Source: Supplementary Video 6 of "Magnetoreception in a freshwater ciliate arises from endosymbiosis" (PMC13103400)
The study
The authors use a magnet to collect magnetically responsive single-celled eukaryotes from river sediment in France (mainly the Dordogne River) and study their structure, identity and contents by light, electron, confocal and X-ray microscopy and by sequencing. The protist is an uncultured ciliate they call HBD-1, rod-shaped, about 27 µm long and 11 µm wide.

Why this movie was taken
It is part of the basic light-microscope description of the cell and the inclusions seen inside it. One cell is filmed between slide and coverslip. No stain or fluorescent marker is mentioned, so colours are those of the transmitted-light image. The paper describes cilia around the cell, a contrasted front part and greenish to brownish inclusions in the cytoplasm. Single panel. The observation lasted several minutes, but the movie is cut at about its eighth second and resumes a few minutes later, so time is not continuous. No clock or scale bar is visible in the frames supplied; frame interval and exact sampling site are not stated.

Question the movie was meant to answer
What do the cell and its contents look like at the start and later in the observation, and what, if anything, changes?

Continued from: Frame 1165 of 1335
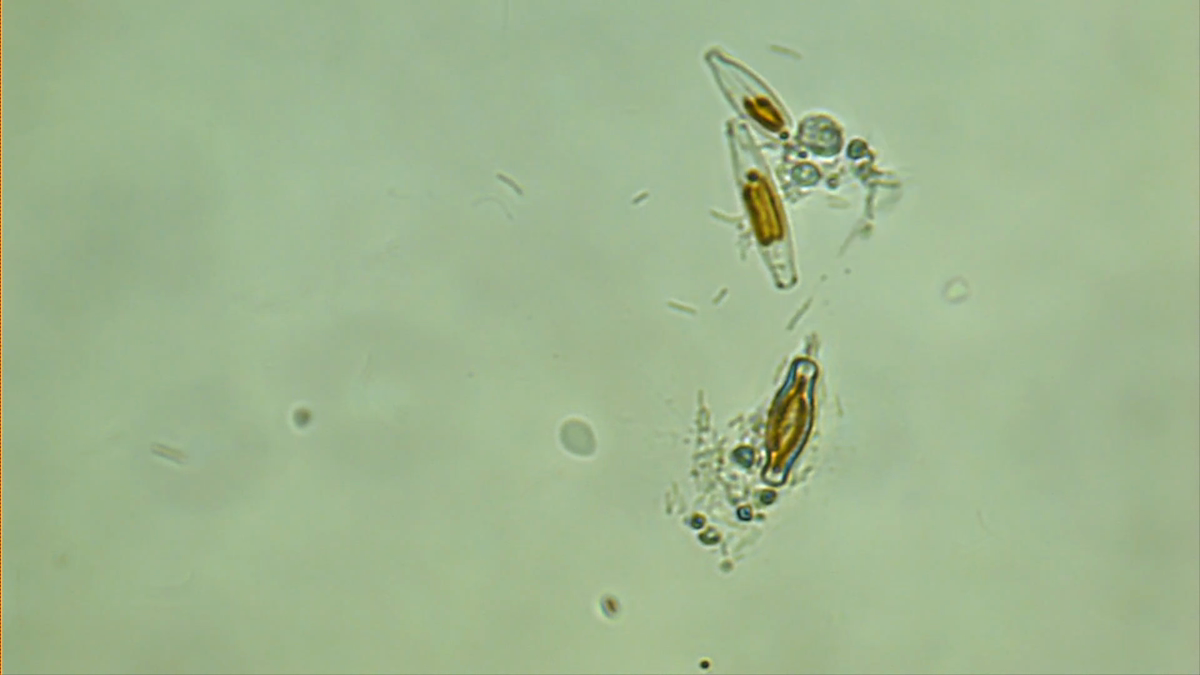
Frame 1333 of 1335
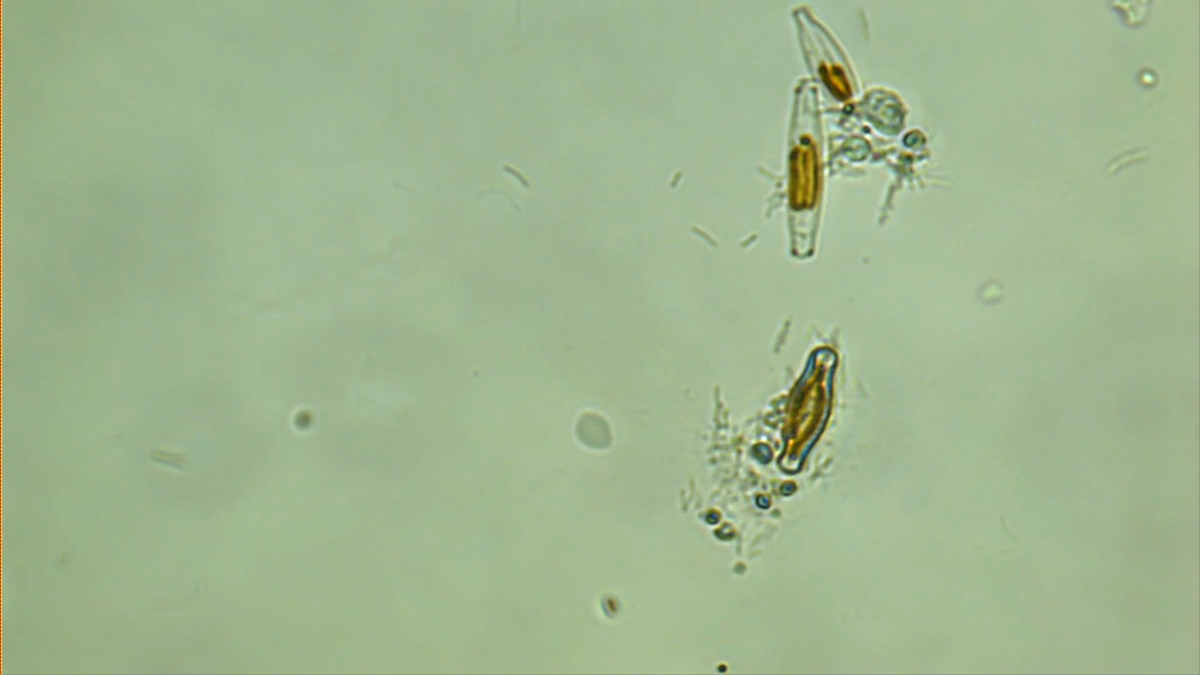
The jolt proves to have been an ejection, and the remains recoil and settle. A ragged rounded fragment about as wide as the lost vesicle, a small ring-like droplet like the lost globule, and several rods appear beyond the side where strands had been flung, then travel outward, fast at first and slowing. The fragment's path runs back roughly through the curved film to the vacated place, so it is probably the vesicle, torn but not dissolved, although unrelated debris cannot be excluded. The rods were not visible there before, so they were probably carried out with it, and may be bacteria from the remains.

The remaining strands gather into a compact tuft. Both partly emptied diatoms swing back to about their earlier angles within some 15 frames, so the links that hold them are springy, and then turn more slowly a little further; fine threads still tie the elongated one to the vesicles. The upper group keeps drifting from the fullest diatom, widening the gap by about a third.

The ciliate has thus passed from an intact cell to two pieces, without visible recovery. Its diatom prey keep their silica cases and pigment without leakage, while what dissolved the cell's integrity remains hidden in the cut.

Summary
HBD-1 is a single-celled ciliate whose cortex holds its rod shape around vesicles, granules and food. In frames 1–262, before the cut at about eight seconds, the cell stays intact and nearly stationary, with a granule-packed end and pigmented bodies in mid-cell. Focus changes reveal separate cilia that mostly hold still; only a small projection at the pole opposite the granules keeps moving, probably a residual beat. No streaming or digestion is visible.

By frame 265, after a few missing minutes, the cell (assuming it is the same one) has lysed. Its remains include at least three diatoms, vesicles, globules, ragged material and short rods. From then on these draw apart continuously, at uneven speed and even while the slide is being moved, probably as weak flow stretches residual cytoplasm or membrane. The last visible strand fades by frame 964, and two pieces then drift apart. Around frame 1165 a vesicle and a small globule are abruptly lost from one piece, which is jolted and springs back; a fragment of similar size, a droplet and rods travel outward, so this was probably an ejection. The silica cases keep their pigment to the end, and the ciliate does not recover.

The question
The movie answers this partly. Its start and end states are clear: frames 1–262 show an intact, rod-shaped ciliate with a granular end and pigmented inclusions, whereas frames 265–1333 show disrupted remains. The later frames identify the main pigmented inclusions as diatoms, most likely ingested prey, with clear cases in frames 265 and 667 and cross-bars in frames 328 and 829. The remains then separate into two groups (frames 829–1333).

The lysis itself falls within the cut, so its timing and cause are unknown, and identity across the cut is assumed. Another cell of the study, under a coverslip (Supplementary Video 3), widens by about a sixth before breaking apart, so swelling or flattening is a reasonable guess. The movie shows neither ingestion nor progressive digestion, and it cannot identify what makes the cell magnetic.

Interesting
1. The elongated diatom is about four-fifths as long as the intact ciliate, if magnification is unchanged, and the three diatoms differ in shape and pigment filling. HBD-1 may swallow large, varied prey, and part of its "clear zone" may have been transparent diatom case. I am confident of the different shapes, less so of digestion stages. Timed feeding, chlorophyll imaging and electron microscopy of the cases would test this.

2. The granular end has no recognisable counterpart after lysis, although several globules persist. Its granules may be fragile, soluble or simply dispersed. Confidence is moderate for the loss and low for the cause. Filming lysis continuously, with membrane and lipid dyes and elemental mapping, would help.

3. Stiff rods lie in and along the remains, some detach, and more fly out at frame 1165, whereas none were visible around the intact cell. Released internal bacteria are the likeliest reading, because the study's X-ray volume (Supplementary Video 7) shows rod-shaped, magnetosome-producing bacteria inside another cell, and a z-stack (Supplementary Video 5) shows thin rods of similar size. Confidence is moderate: similar rods float nearby and the field may have changed at the cut. Filming lysis in a rotating magnetic field, with bacterial FISH, would show whether the freed rods are bacteria and magnetic.

